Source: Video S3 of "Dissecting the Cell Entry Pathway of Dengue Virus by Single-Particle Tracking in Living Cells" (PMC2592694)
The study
The authors follow single fluorescently labelled dengue virus particles (serotype 2, strain PR159 S1) in living BS-C-1 cells (African green monkey kidney) that express fluorescent markers of cell structures.

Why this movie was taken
It is an example of one particle tracked in a cell co-expressing two endosome markers. Red is DiD, a lipophilic dye in the viral membrane, largely quenched at the start; it brightens when diluted into another membrane. Blue is Rab5-eCFP (mainly early endosomes), green is Rab7-eYFP (mainly late endosomes); endosomes carrying both are called intermediate. Single merged panel; a white circle marks the tracked particle, and letters appear at moments chosen by the authors. DiD was recorded at 2 frames per second; CFP and YFP excitation alternated at 0.5 Hz, so blue and green update only every 4 recorded frames and may seem to lag behind red. Playback is 10× real time. No clock or scale bar is visible in the frames seen.

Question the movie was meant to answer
Which marked compartments, if any, does the circled particle associate with over time, and do its movement and dye signal change?

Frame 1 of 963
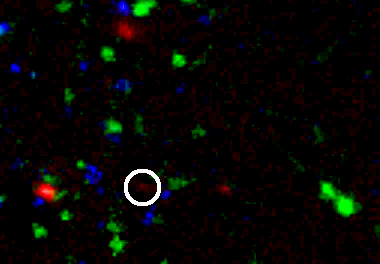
A dengue virion is being followed in a living kidney epithelial cell, and at the start it lies in neither marked compartment: its DiD signal is barely above background, and the circle holds no clear Rab5 or Rab7 signal, although endosomes carrying each marker lie just outside it. The faint signal fits a virion whose dye is still self-quenched in an unfused envelope. It may be at the plasma membrane, in a coated pit or in an unlabelled vesicle; this frame cannot tell.

Dengue is known to enter largely by clathrin-mediated endocytosis. Rab5 organises early endosomes, and Rab7 replaces it as they mature, acidify and move along microtubules. Low pH rearranges the viral E protein into fusion trimers, which merge the envelope with the endosomal membrane and free the genome. Fusion would dilute DiD and make it brighten, so the experiment can ask which Rab identity the carrier has at that moment.

Around the particle, most endosomes carry predominantly Rab5 or Rab7, with several touching or partly overlapping, so the cell offers compartments at different stages of maturation. A few other DiD spots are much brighter, one beside both Rab markers; these may be particles that have already fused, or aggregates.

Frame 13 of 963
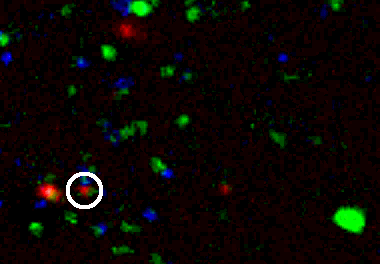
The virion makes a quick run and then stops beside a small Rab5-positive early endosome, the first marked compartment it meets. Nearly all the displacement comes at the start. If the frames are continuous, that speed suggests microtubule motor transport of a carrier vesicle, so the virion was probably already internalised. It then only jitters while a Rab5 spot stays next to its DiD signal for several seconds, the stretch marked "A". The two sit side by side, so this could be docking, or a shared endosome offset by the marker lag. By the end that spot is gone, with Rab5 at the virion's other side and faint Rab7 close by; delivery into an endosome is not yet established.

DiD is more visible than at the start but fluctuates, so this is not evidence of envelope fusion; less motion blur could explain it.

Elsewhere, two touching Rab7 endosomes become one large, persistent body, probably by late-endosome fusion.

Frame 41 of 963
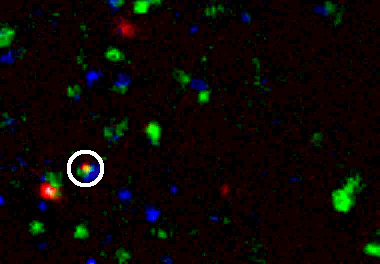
The virion now appears to enter an endosome carrying both Rab5 and Rab7, an intermediate compartment. Over roughly 14 s, a Rab5-rich body with a weaker Rab7 signal comes to lie against the virion (the moment marked "B"). DiD then overlaps its edge, and soon all three signals coincide. They stay together through small shifts, which supports delivery more strongly than the earlier side-by-side contact at "A". The virion's carrier vesicle has probably docked and fused with this endosome, a step in which Rab5 is known to recruit tethering factors, although overlap at this resolution cannot exclude tight tethering.

By the end, DiD overlaps Rab7 most strongly while Rab5 lies to one side. The two Rabs may occupy separate membrane domains, but marker lag could also offset them, so this is not yet evidence of Rab5 loss.

DiD shows no sustained rise, so viral envelope fusion is not apparent; entering an endosome by vesicle fusion would not itself dequench dye in an intact virion.

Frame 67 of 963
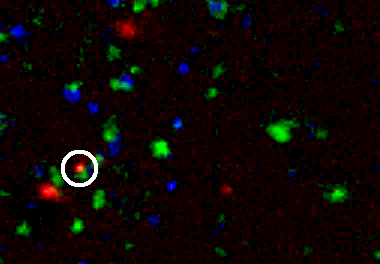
The virion stays with its intermediate endosome through most of this roughly 13 s interval, and the carrier barely travels. DiD, Rab7 and Rab5 drift together while the Rab5 signal persists along one side, which strengthens the case for delivery over a chance crossing. Near the end DiD shifts to the edge of the Rab7 signal and Rab5 becomes faint. The endosome may be losing Rab5 as it matures, but the virion has just moved and the Rab images lag, so neither Rab5 loss nor exit from the endosome is established.

DiD brightens gradually, by about a quarter over the interval and to nearly twice its level in the first 10 s of the movie, while the other DiD particles do not brighten. The climb is slow and modest, so it may come from the virion moving into better focus or blurring less as it slows; partial dequenching is possible, but envelope fusion is not evident.

Elsewhere, a large Rab7 body stretches and separates within a few seconds into two endosomes that move apart, probably pulled by microtubule motors. If this is the body I thought had formed by fusion, the two may only have been tethered.

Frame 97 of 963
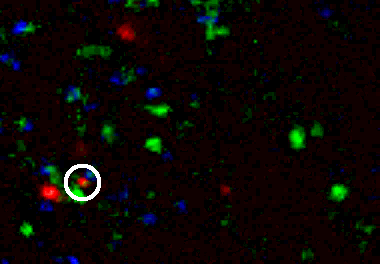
The virion appears to remain with an intermediate endosome that carries both Rab5 and Rab7. Over about 15 s it drifts only slightly. All three signals overlap soon after the interval begins, and both Rabs then stay against the DiD spot until near the end. Because Rab5 returns and persists, its faintness in the last note now looks like fluctuation or marker lag, not Rab5 loss or virion exit.

The Rab7 signal shifts from one side of the virion to another while Rab5 stays mostly beside it. The endosome may be turning or rearranging its Rab domains, but several small vesicles crowding around the virion could look the same. By the end a bright Rab7 endosome lies against the virion on the side away from a smaller body carrying both markers. This could be the start of docking with a later compartment, though it may only be passing.

DiD flickers and ends no brighter than it began, so the viral envelope has probably not yet fused.

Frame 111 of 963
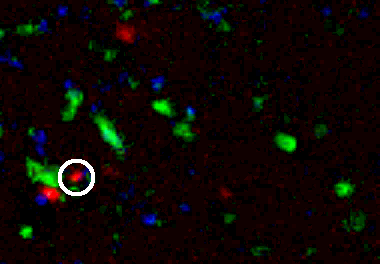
The virion's contact with the bright Rab7 endosome turns out to be brief. Over about 7 s, the Rab7 signal first overlaps the DiD spot, then leaves the virion, while a Rab7 cluster beside the neighbouring bright DiD particle becomes larger. The late endosome probably passed by or docked briefly and joined that cluster, without taking the virion with it, so the possible docking I raised in the last note does not appear to have led to lasting delivery. Marker lag makes the exact moment of separation uncertain.

Rab5 stays close, briefly coincides with DiD, and ends at the virion's side with only faint Rab7 nearby. The virion therefore probably remains in a small endosome carrying Rab5 and little Rab7. DiD looks stronger late on, but losing the Rab7 overlap also makes it stand out, and the gain is too small and short to indicate envelope fusion.

Nearby, a compact endosome with both Rabs lengthens several-fold and gains Rab7 signal, perhaps by tubulating under motor pull or joining another vesicle; motion during exposure could exaggerate its length.

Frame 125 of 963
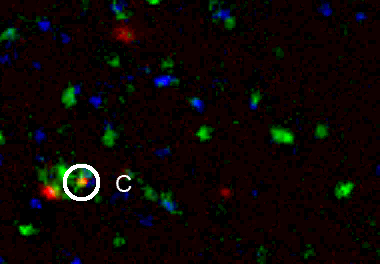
The virion's endosome regains Rab7 while keeping Rab5 close by, so the virion now appears to sit in an intermediate compartment again. Faint Rab7 first lies beside the DiD spot. By the moment marked "C" it overlaps the DiD spot, and the overlap persists for the roughly 5 s that follow, while Rab5 stays along one side. Rab7 could be recruited from the cytosol; in other work, Rab5 helps bring in the Mon1-Ccz1 complex, which activates Rab7. Because patchy Rab7 links the virion to the neighbouring cluster, contact or fusion with a Rab7 vesicle is equally plausible. The carrier barely moves, and DiD shows no clear sustained brightening beyond what the Rab7 overlap adds, so envelope fusion is still not evident.

The elongated endosome nearby stretches further and then separates within about 3 s into a compact body with both Rabs and a Rab7-rich strand that moves away. This favours tubulation and fission, probably under motor pull, over motion blur.

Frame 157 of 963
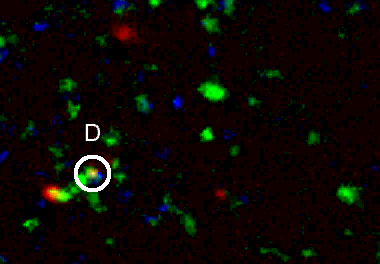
The virion's endosome remains an intermediate compartment while it makes close, changing contact with the neighbouring Rab7 cluster. Over about 16 s, Rab7 first builds up around the DiD spot and becomes continuous with the cluster, and all three signals coincide midway. The cluster then draws away, leaving DiD with Rab5 and little Rab7, before Rab7 overlaps the virion again at "D". This come-and-go favours repeated docking or transient "kiss-and-run" fusion with Rab7 vesicles over steady Rab7 recruitment from the cytosol, although close crowding could look similar. Rab5 stays at the virion's side, so the endosome has not completed conversion to a late one. DiD ends no brighter, so envelope fusion is still not evident.

The neighbouring bright DiD particle now partly overlaps Rab7, so the same cluster may be contacting its carrier too. Farther off, a large Rab7 endosome creeps, then runs quickly, stretching before becoming compact again, as expected of microtubule motor transport.

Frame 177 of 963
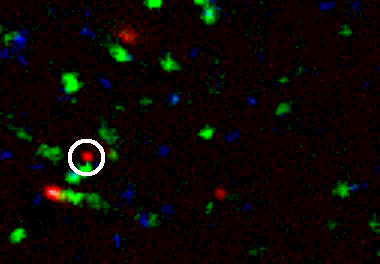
The virion's carrier loses its Rab5 signal over these 10 s, in the stretch marked "D", and the virion moves to the edge of the Rab7 signal. At first DiD overlaps Rab7 with a Rab5 patch beside it. Within about 7 s that patch is gone, and Rab5 around the virion has dropped to roughly a tenth of its earlier extent, while a body carrying both Rabs lies at the far end of the same Rab7 structure. This fits separation of a Rab5-bearing part better than slow release from the whole membrane, although no clean split is resolved and the loss is only seconds old.

After "D" the virion makes a short step away from the cluster and settles with Rab7 against one side only. It may occupy one end of an elongated endosome or be leaving in a separate carrier, and marker lag could add to the offset, so exit is not established.

DiD stands out more clearly late on, partly because Rab7 no longer overlaps it; one brief brighter moment does not establish envelope fusion. The neighbouring bright DiD particle also loses much of its Rab7 overlap, consistent with transient contact.

Farther away, a large Rab7 body travels, elongates and resolves into two separate endosomes, suggesting motor-driven fission or separation of tethered endosomes.

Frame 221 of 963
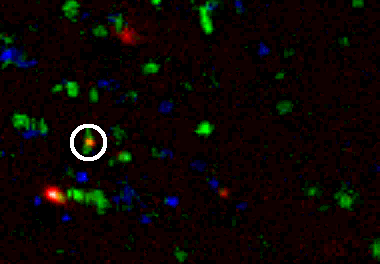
The virion now appears to sit in a predominantly Rab7-positive compartment, so its carrier has probably moved closer to late-endosome identity. For roughly the first half of these 22 s, Rab7 stays against one side of the DiD spot. It then overlaps the virion completely and travels with it in a short step away from the neighbouring cluster, ending as a narrow Rab7 signal on both sides of DiD. This shared movement argues against the virion having left in a separate carrier, the possibility I raised last time.

Clear Rab5 is now absent from the virion, while a nearby Rab5 body stays behind. Loss of Rab5 during maturation or separation from a Rab5-bearing neighbour could explain this, and the loss still needs to persist. DiD brightens briefly early on but is not brighter at the end, so envelope fusion is still not evident.

Elsewhere, another DiD particle appears, lingers for about 3 s and then moves steadily out of the field within about 4 s, without clear Rab5 or Rab7 on it. Rapid transport is one possible reading.

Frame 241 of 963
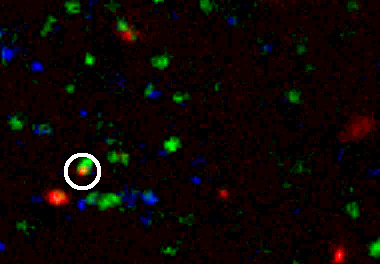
The virion stays with its Rab7-positive endosome and the two move together again, which strengthens the case for a predominantly late carrier. For the first 6 to 7 s they creep while Rab7 lengthens along one side of the DiD spot. They then make a quicker step toward the neighbouring Rab7 cluster, and Rab7 becomes compact, with DiD overlapping one end. The virion probably lies near the rim of an endosome that turned or changed shape under motor pull, although a small carrier tethered to it could look similar.

During this step the virion briefly abuts the nearby Rab5 body, which is then displaced toward the cluster. Rab5 on the carrier itself stays at most faint. DiD is brighter midway but not at the end, so envelope fusion is still not evident.

Diffuse DiD patches appear far apart on the other side of the field within seconds. They suggest out-of-focus virions drifting in the medium, which may also explain the fast particle I attributed to transport last time.

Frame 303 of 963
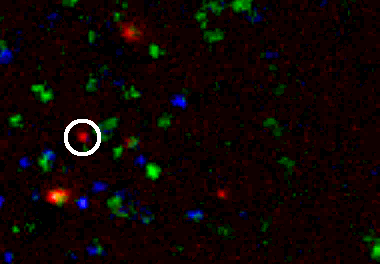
The virion appears to lose its close association with the Rab7 endosome late in this roughly 31 s interval. For about the first 20 s, DiD stays overlapped or flanked by Rab7, which changes from compact to elongated while the pair creeps along and then reverses. The virion then steps quickly away from the bright DiD particle and keeps moving more slowly, leaving only a small Rab7 remnant beside DiD that fades further. Faint Rab5 touches its edge at the end, while a larger Rab7 body with some Rab5 lies just outside the circle.

The virion may have left in a Rab7-poor carrier, or an endosome tethered to its own may have detached. Marker lag could exaggerate the offset, but the weak Rab7 lasts at least 5 s. The late-carrier identity I favoured is therefore less secure.

DiD looks purer without Rab7 overlap, but it dims again by the end, so envelope fusion is still not evident.

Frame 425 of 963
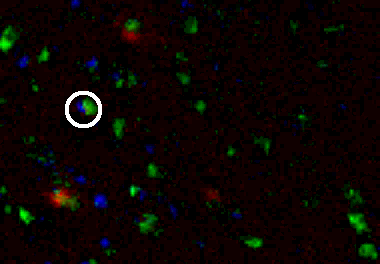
The virion's compartment is joined by a large Rab7 body in the stretch marked "E", at the start of this roughly 61 s interval. The body that lay just outside the virion's immediate surroundings swings against DiD within about a second and covers it by 8 s, raising the Rab7 around the virion more than tenfold. Its far end, which carries Rab5, then draws away over the next several seconds and leaves a smaller Rab7 endosome beside DiD. This sequence suggests docking or fusion followed by fission, although a brief pressing together could look similar. The separation I described last time was therefore temporary.

Rab7 stays at the virion as the pair drifts, reverses and moves farther from the neighbouring bright DiD particle, which favours delivery or firm tethering. Rab5 around the virion is small and intermittent until a clear Rab5 body lies against it at the end, so the carrier may still be intermediate or may only be touched by a Rab5 vesicle.

DiD falls to about a third of its brightness soon after "E". Every other DiD particle dims within the same few seconds, so this is a focus change and not loss of dye from the virion. Envelope fusion is still not evident.

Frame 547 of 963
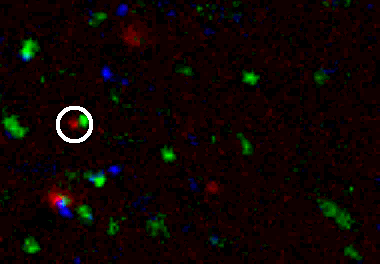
The virion now travels with an almost purely Rab7-positive endosome, so its carrier has probably reached late-endosome identity. Rab5 is clear beside DiD at the start, but as a separate body that slips around the virion and is left behind within about 5 s as the pair moves on. It shows no convincing return over the rest of this roughly 61 s interval, apart from a faint trace late on. The Rab5 therefore belonged more probably to a neighbour or a detaching vesicle than to the whole carrier membrane, which would make the intermediate identity in my last note apparent only.

The pair moves away from the neighbouring bright DiD particle, reverses, pauses and then moves back toward it, as expected if opposing microtubule motors share the cargo. Rab7 stays on the same side of the virion despite these reversals, which marker lag alone would not readily explain; a position at the endosome's rim, a tethered carrier or a small fixed offset between the dye and marker images could. By the end the two signals barely overlap.

DiD recovers part of its brightness, arguing against bleaching as the main cause of its faintness, but shows no sustained rise beyond that. Envelope fusion is still not evident.

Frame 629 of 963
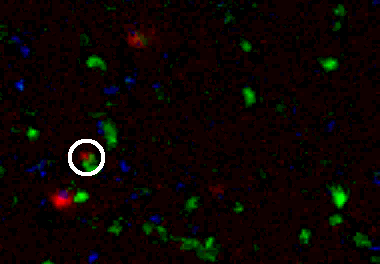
The virion stays with its Rab7-positive endosome for these roughly 41 s, which strengthens the late-endosome reading. The near-separation in my last note was temporary: within about 14 s DiD and Rab7 overlap strongly, and they stay in contact afterwards. The pair first shifts away from the neighbouring bright DiD particle, reverses, makes its largest step back toward it about midway and then slows. Keeping contact through these reversals favours a virion near the rim of the endosome, though a firmly tethered carrier remains possible.

Rab7 dims and lengthens after the large step, and its bulk ends on a different side of DiD, so the endosome probably turned or deformed under motor pull. Another Rab7 body with Rab5 comes close and then lies apart, with no clear fusion. Rab5 reaches only the carrier's vicinity, so its loss now looks lasting.

The bright DiD particle, by contrast, keeps Rab5 with Rab7 mostly beside it. The tracked virion's DiD fluctuates without a sustained rise, so envelope fusion is still not evident.

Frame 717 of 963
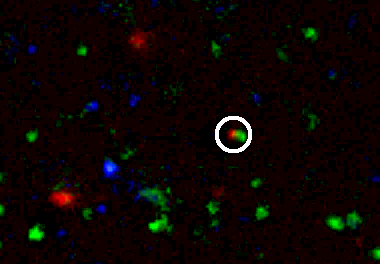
The virion makes its longest journey yet, carried by an endosome with Rab7 and no clear Rab5, so it is now most probably travelling in a late endosome. For the first 15 s of this roughly 44 s interval it barely moves, with Rab7 shrinking beside it, before a body bearing Rab7 and Rab5 comes against it. Rab7 then overlaps DiD as both leave the neighbouring bright DiD particle behind in two bursts of travel in much the same direction, separated by a pause of several seconds and followed by a stop. Such stop-and-go travel fits microtubule transport with one motor type dominating, though the nucleus is not visible to tell inward from outward.

The Rab5 body stays visible as the run begins and is left behind while part of the Rab7 goes on with the virion. The virion may have docked with a new Rab7 carrier and pulled it free of its Rab5-bearing end, or its own endosome may merely have slipped away from a neighbour.

At the end Rab7 lies ahead of DiD although the virion has already stopped, so marker lag does not explain the offset. DiD fades early in the run and ends compact and somewhat brighter, but this must persist before it suggests envelope fusion.

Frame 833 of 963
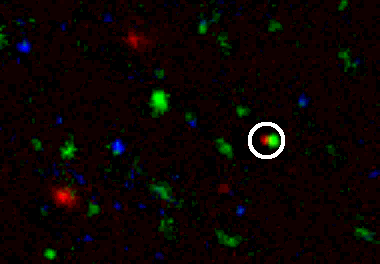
The virion keeps its Rab7-positive, Rab5-free carrier for this roughly 58 s interval, which strengthens the late-endosome reading. The pair continues its run away from the bright DiD particle for about 14 s, pauses about 13 s, reverses part of the way in about 6 s, and then alternates shorter steps, ending in the original direction again. This fits opposing microtubule motors sharing the cargo, rather than the lasting dominance of one that I suggested last time.

Rab7 stays mainly on the virion's far side during travel in both directions and during the pause, at much the same short distance, so marker lag cannot explain the offset. The virion may lie near the rim of the endosome or in a firmly tethered carrier, but a small fixed offset between the dye and marker images could also contribute. The few moments when Rab7 shifts fully onto the virion show that at least part of the offset changes.

DiD's brighter appearance in the last note was not the start of a clear rise: the signal weakens, recovers and ends much as it began, so envelope fusion is still not evident.

Nearby, a faint untracked DiD particle touches Rab7, then later Rab5, without lasting association with either.

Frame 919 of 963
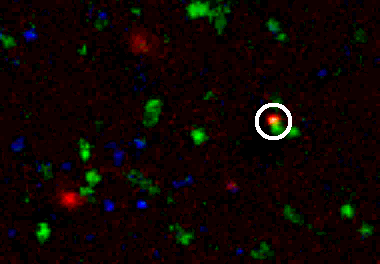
The virion shows its clearest sign yet of possible envelope fusion, while its carrier keeps Rab7 and shows no clear Rab5. For about 28 s of this roughly 43 s interval the pair makes little net progress, and DiD and Rab7 alternate between lying side by side and overlapping broadly. This favours a virion inside the late endosome over a tethered carrier.

The pair then makes a fast run of about 7 s and reverses over a similar distance, as expected if opposing microtubule motors share the endosome. Rab7 trails DiD on the outward run and again at the end of the reversal, so here, unlike earlier, marker lag could explain the offset.

DiD fluctuates until the fast run, then climbs over about 15 s to nearly twice its earlier signal and stays high to the end, while the neighbouring bright DiD particle stays level. This could be dye dequenching as the envelope starts to merge with the endosomal membrane, but the rise begins as the carrier moves, so a change in its depth could look the same, and the rise must persist.

The faint untracked DiD particle is repeatedly beside Rab5 and ends overlapping it, so its association may be more lasting than I suggested.

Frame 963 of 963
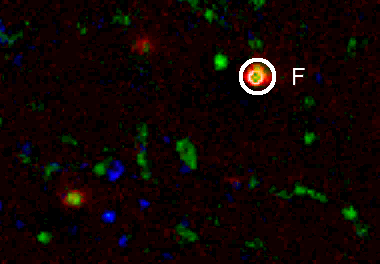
The virion most probably fuses its envelope with the membrane of a Rab7-positive, Rab5-free late endosome. After a pause, the pair makes a short step, pauses again, then runs quickly and turns partly back. Throughout this DiD stays at the raised level I flagged last time, so that rise was sustained. In about the last second or so, at "F", DiD then at least doubles abruptly and spreads much wider, surrounded by its own halo. Other DiD particles do not brighten, and the neighbouring bright one even dims, which favours dye dequenching over a general focus change. The earlier rise may have been a slow first phase of lipid mixing or only a change in depth. The ring at the centre is display saturation, not viral structure, and it hides how the markers overlap DiD in these final frames.

Just beforehand, another Rab7 endosome touches the carrier, then lies apart by the time DiD jumps. It might have exchanged content, but no link to fusion is shown. In other work, low pH and the anionic late-endosomal lipid BMP promote dengue fusion (PMC2951369). DiD reports lipid mixing, not genome release, and the movie ends too soon to show persistence.

The neighbouring bright DiD particle now overlaps Rab7 strongly.

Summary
Endosomes carry internalised dengue virions as Rab5 gives way to Rab7. In other work, falling pH then triggers E-protein fusion, which would dilute and dequench DiD in the endosomal membrane. At 2 frames per second, the movie covers about 8 min. The virion starts dim and without clear markers, runs quickly, and within a few seconds stops beside a Rab5 endosome ("A"). By about 20 s it overlaps Rab5 and Rab7 ("B"), probably inside an intermediate endosome. Until about 80 s, Rab7 contact comes and goes while Rab5 mostly stays close ("C"); Rab5 is then lost within a few seconds at "D", by about 87 s. Rab7 predominates afterwards, apart from partial separation near 150 s that ends when a large Rab7 body joins the virion's compartment ("E", about 152–160 s) and its Rab5-bearing end draws away. A Rab5 body touches the carrier around 210 s and another near 330 s, and both are left behind, so the carrier is probably late. The virion and Rab7 then move together with pauses and reversals, including long runs after about 330 s, as expected of microtubule motors. DiD climbs from about 445 s, stays high, and at about 480 s jumps sharply ("F"), most probably by envelope fusion.

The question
The movie answers this largely, but only partly for the early steps. The virion contacts Rab5 first (by frame 13), appears to join an intermediate endosome (by frame 41), loses Rab5 by about frame 177, and ends with Rab7 and no clear Rab5 (frames 547–963). Frame 111 shows weak Rab7 beside it, frame 221 clear overlap, and frame 629 only partial overlap. Marker lag, a possible small image offset and limited resolution leave entry, tethering and the way Rab5 is lost uncertain. Movement changes clearly, from local jitter to long, reversing runs (frames 661–919). DiD roughly doubles slowly over the first 40 s, dims together with every other DiD particle near 170 s (a focus change), and recovers. It then nearly doubles from about frame 890 and at least doubles again within about 1 s just before frame 963, without brightening of its neighbour. The final jump is strong evidence for lipid mixing in a late endosome, though its persistence is not shown.

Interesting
1. The virion spends roughly 4 min with mainly Rab7 before DiD jumps, despite a brief Rab5 contact near 330 s. Rab7 may therefore be insufficient to trigger fusion; pH or lipids such as BMP, a known cofactor for dengue fusion (PMC2951369), may set the timing. Confidence is moderate for the delay, low for the cause. Track pH-sensitive and DiD-labelled virions together, or block BMP.

2. Rab7 bodies repeatedly touch and leave the virion's carrier (about 45–90 s, and most clearly at "E"). This could be kiss-and-run exchange rather than steady maturation, but crowding could look similar. Confidence is low to moderate. Use simultaneous faster imaging with a content-mixing dye, and deplete HOPS tethers.

3. A nearby endosome with both Rabs lengthens, then splits into a body with both markers and a Rab7-rich strand (about 50–62 s). Fission may sort Rab domains and so change carrier identity, as the virion's own Rab5 losses also suggest. Confidence is moderate for separation, low for sorting. Use super-resolution imaging, nocodazole and motor inhibition.

